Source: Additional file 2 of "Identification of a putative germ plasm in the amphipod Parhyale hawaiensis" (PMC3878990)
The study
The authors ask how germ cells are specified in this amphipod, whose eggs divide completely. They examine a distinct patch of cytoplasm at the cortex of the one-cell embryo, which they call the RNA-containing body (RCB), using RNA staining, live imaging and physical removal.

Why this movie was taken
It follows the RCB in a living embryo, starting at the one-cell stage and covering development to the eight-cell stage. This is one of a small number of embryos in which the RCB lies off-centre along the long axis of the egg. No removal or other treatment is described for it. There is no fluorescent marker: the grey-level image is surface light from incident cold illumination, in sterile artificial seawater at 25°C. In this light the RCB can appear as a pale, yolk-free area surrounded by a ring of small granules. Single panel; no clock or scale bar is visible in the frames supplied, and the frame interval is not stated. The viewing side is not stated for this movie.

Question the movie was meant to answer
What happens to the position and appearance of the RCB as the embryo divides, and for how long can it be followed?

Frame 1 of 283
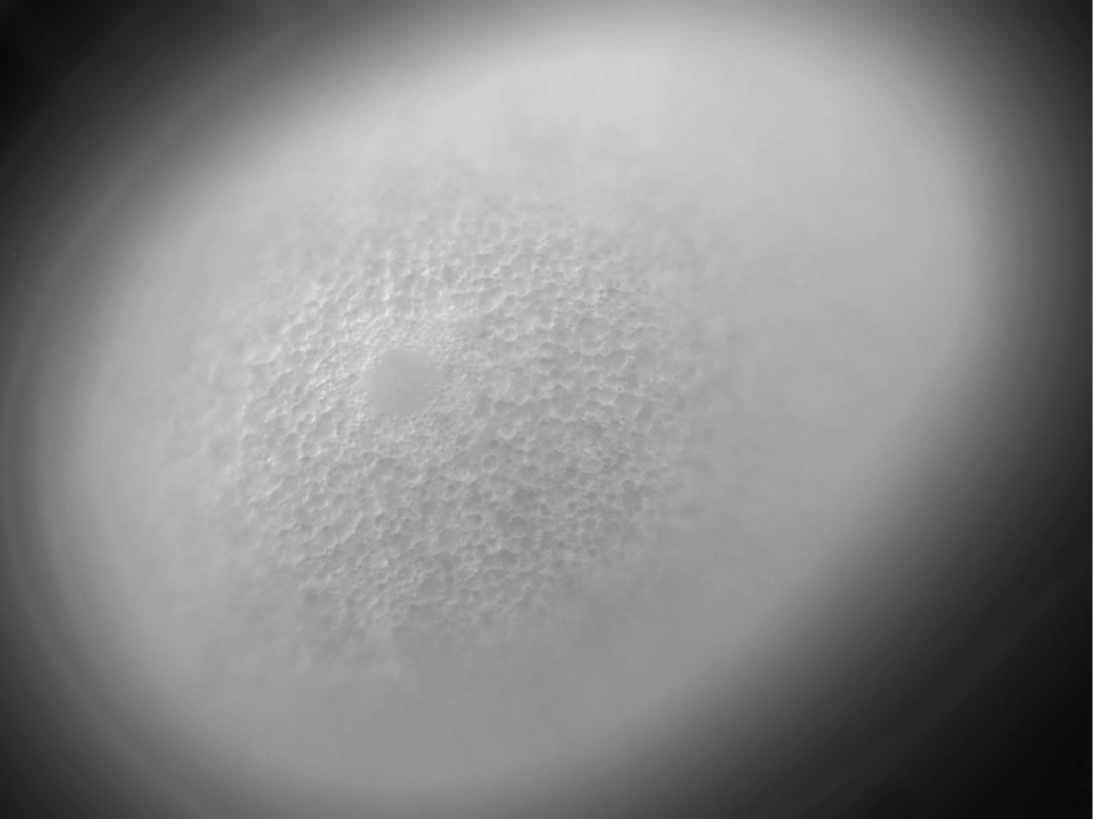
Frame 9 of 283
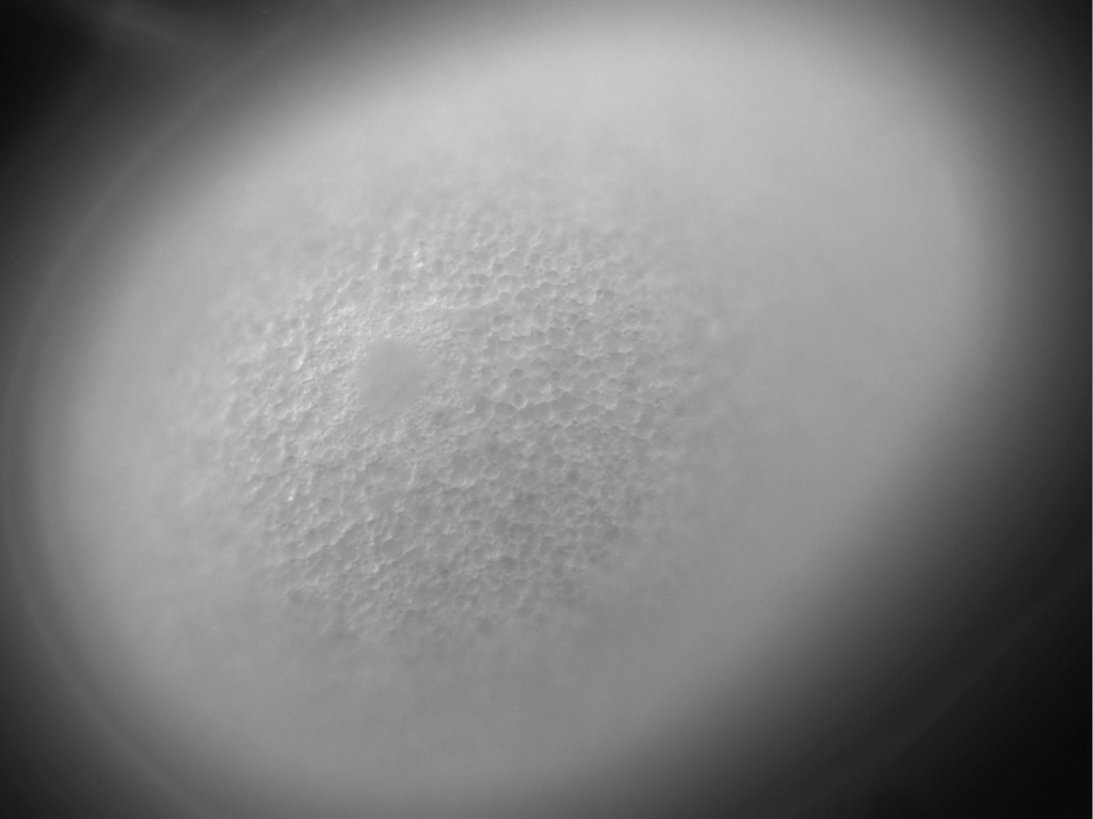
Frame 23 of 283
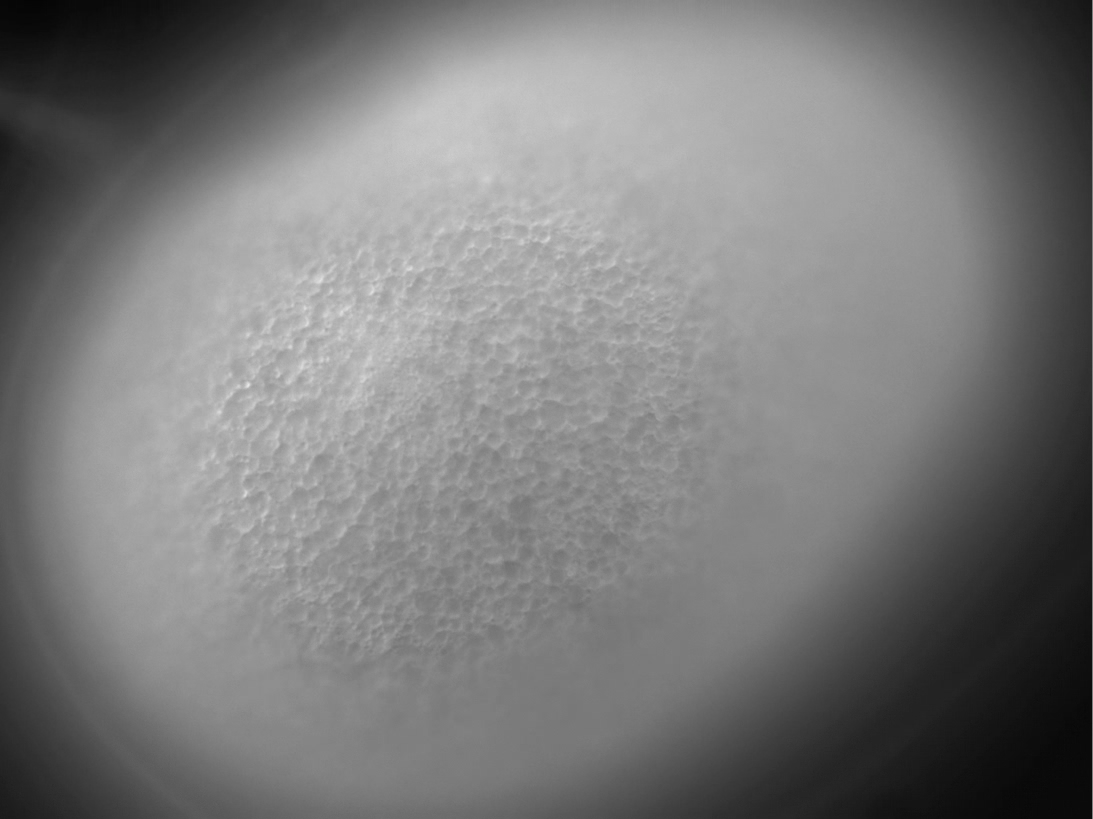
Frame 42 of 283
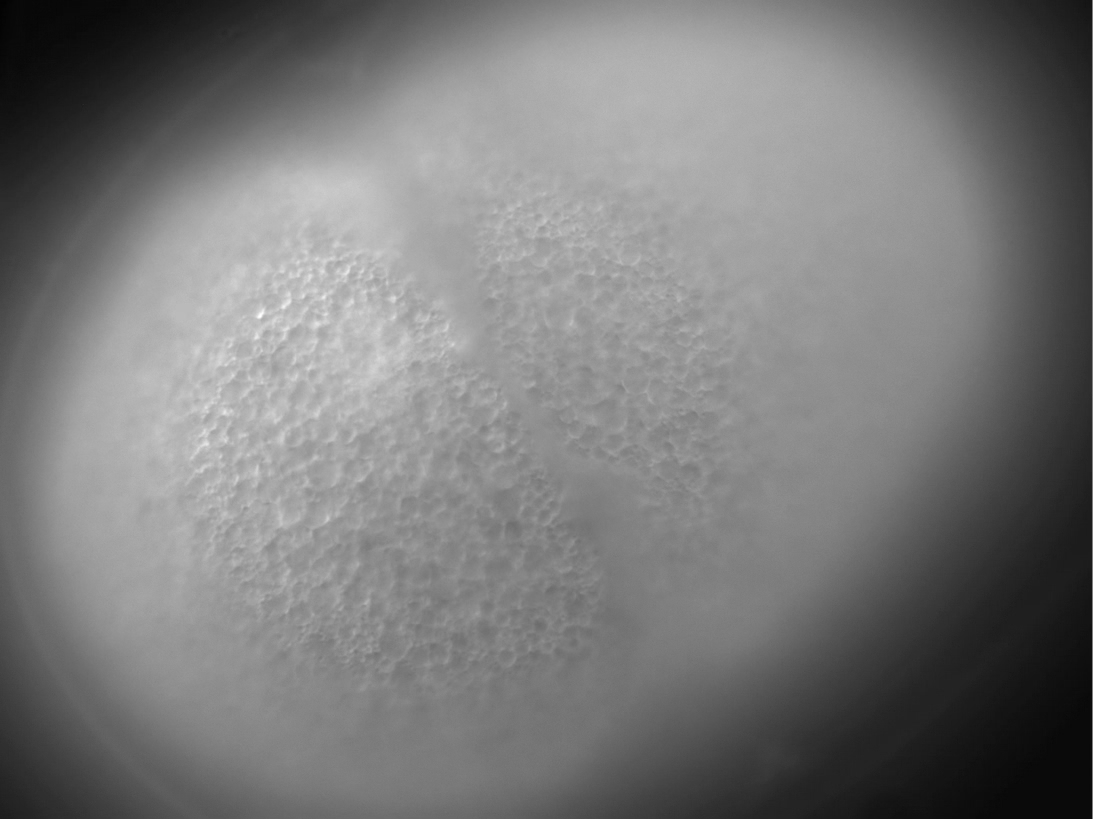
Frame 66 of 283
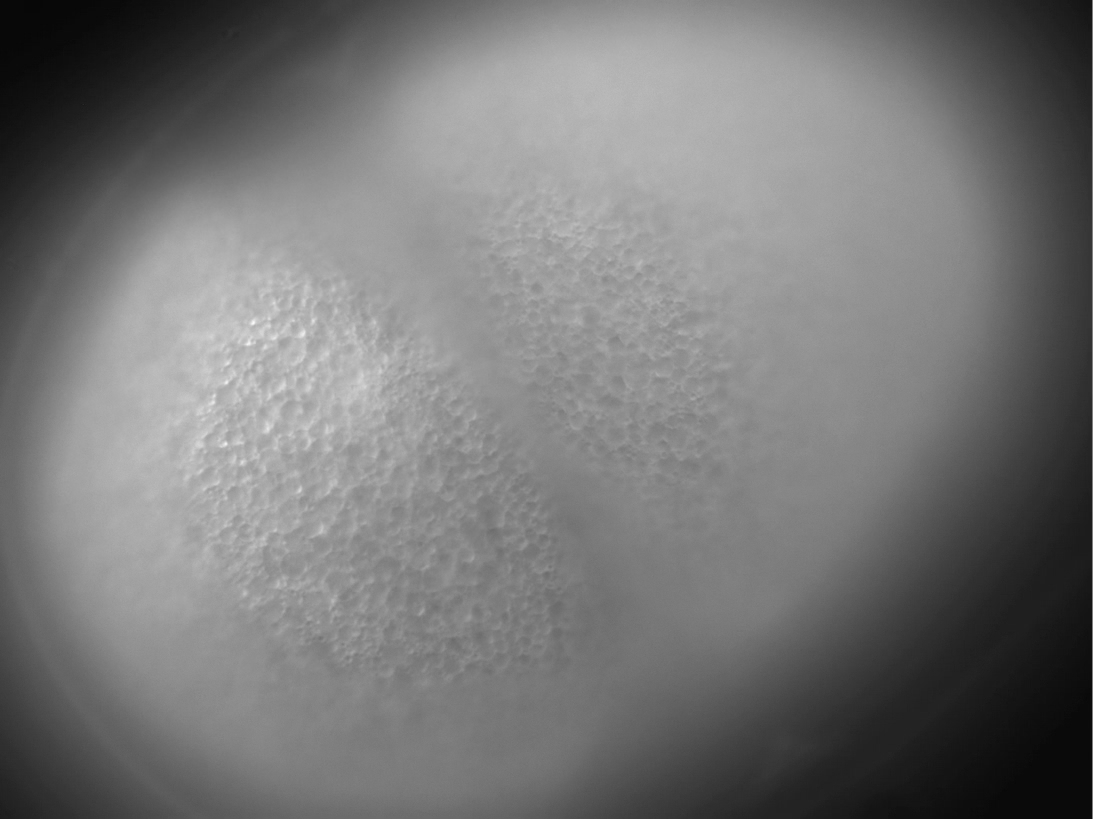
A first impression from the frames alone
First cleavage passes beside an off-centre RCB, so the visible site enters only one cell. Seen: the furrow forms along the edge of the fine-granule field, which stays on one side, and no matching field appears in the sister. In a companion embryo the furrow runs through the site. Inference: the furrow plane does not need to bisect the RCB, so RCB position and cleavage plane can be uncoupled. If the RNA follows the visible site, its early inheritance differs between embryos, and later steps would have to tolerate or correct this.

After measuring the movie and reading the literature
First division can miss the egg's germ patch
In one filmed egg of this shrimp-like animal, the first division passed beside an off-centre patch linked to germ cells, so its visible remnant stayed in one cell until the second division cut in there, as the authors already report.

What cannot be tested here comes first. Surface light shows neither RNA nor material below the cortex, no cell's fate is followed, and only one off-centre embryo is filmed.

Parhyale eggs carry a cortical patch, the RCB, that is needed for germ cells. The reader noticed that in this embryo the first division passes beside the patch. In this one embryo that is correct.

The RCB starts as a smooth disc about 60 px wide. It closes in frames 13-16, before any furrow, leaving a field of fine granules. The camera does not drift. The first furrow, fitted in frames 28-33, lies 74-81 px from the disc's last position. Of points seeded up to 100 px around the site, 180 of 180 end in the same cell; only at 120 px do a few cross. A pale remnant is visible until about frame 108, and the second furrow then opens at that spot. In the companion embryo, with a central RCB, the furrow runs through it.

One part is weaker. That the sister has no matching fine-grained field rests on the eye and on tracking. Granule counts support it in frames 32-36 (0 of 65 dense boxes on the sister side), but not clearly in frames 28-30, when the sister margin also has a few dense boxes. The same measure in the companion movie is two-sided only at two of the five frames tested after the furrow began or nearby (78 and 80). A flow count there was spoiled by a badly placed line, though its overlay shows the rings straddling the furrow.

The inference that the first furrow need not bisect the RCB follows from the images. Nothing shows what sets the two positions, so a mechanism of uncoupling is untested. The idea that germ-line RNA inheritance differs between embryos and is corrected later is also untested: vasa, gcl and orb are seen at two cells only around both nuclei, and the authors suggest they may be degraded or undetectable.

The paper already reports the event in its Results, its Discussion and this movie's legend. None of its five figures plots it. What is left is a distance, the 'one cell' wording and a short crease in frames 31-39. The nearest case elsewhere is amphioxus, whose germ granule routinely enters one of the first two cells.

Verdict: real, and already reported. Labelling RNA or protein in off-centre embryos at two and four cells would test the rest.

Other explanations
1. Material below the surface is split although the visible site is not. For: the disc fades before the furrow; the authors describe the yolk-free region moving below the cortex; the RCB is a tapering cone. Against: visible field is well clear of the furrow. About 15%; undecidable here.
2. Some fine granules do enter the sister. For: dense boxes on the sister margin at frames 28-30. Against: these fall to 0/65 in frames 32-36, and flow puts only points 120 px out across the line; ordinary small surface grains or furrow squeezing would do the same. About 10%.
3. The remnant is ordinary cortex, not RCB. For: clear centre lost by frame 16. Against: continuous flow; the same coalescing in Additional file 1; the authors' reading. About 7%.
4. Focus, light or drift artefact. Against: no drift, sister surface resolved. About 3%.
5. RNA inheritance varies and is corrected later. vasa, gcl and orb are seen at two cells only around both nuclei; whether off-centre embryos were stained is not said. Cannot tell.

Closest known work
Nearest: PMC3878990 (opened, main text read in four overlapping parts; source): same movie and event. Left as new: a measured furrow-to-site distance, the explicit one-cell wording and the crease, all small.
PMC3572164 (opened, keyword passages): Parhyale maternal RNAs unequal at four and eight cells, no localised RNAs seen at one cell; no furrow-RCB geometry in the passages read.
PMC7806126 (opened, keyword passages): amphioxus germ granule enters one of the first two cells; routine there, an occasional variant here.
PMC3630083, PMC12130248 (search results only): zebrafish germ plasm segregation and furrow transport; different setting.

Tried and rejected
Band-ratio texture map: inconclusive here. Granule-density boxes: supportive but not decisive, and inconsistent across frames of Additional file 1. Flow in Additional file 1 as positive control: the overlay shows the tracked rings straddling the furrow, but my side counts (36/0, 36/0, 24/12 above/below for rings of 20, 40, 60 px) used a line guessed by eye that falls below the visible furrow, so they are not usable as counts. One combined script returned nothing and was rerun in parts. Drift or splice as cause: rejected. Additional files 3 and 4 start too late. Searches found no independent report of this variation in Parhyale.

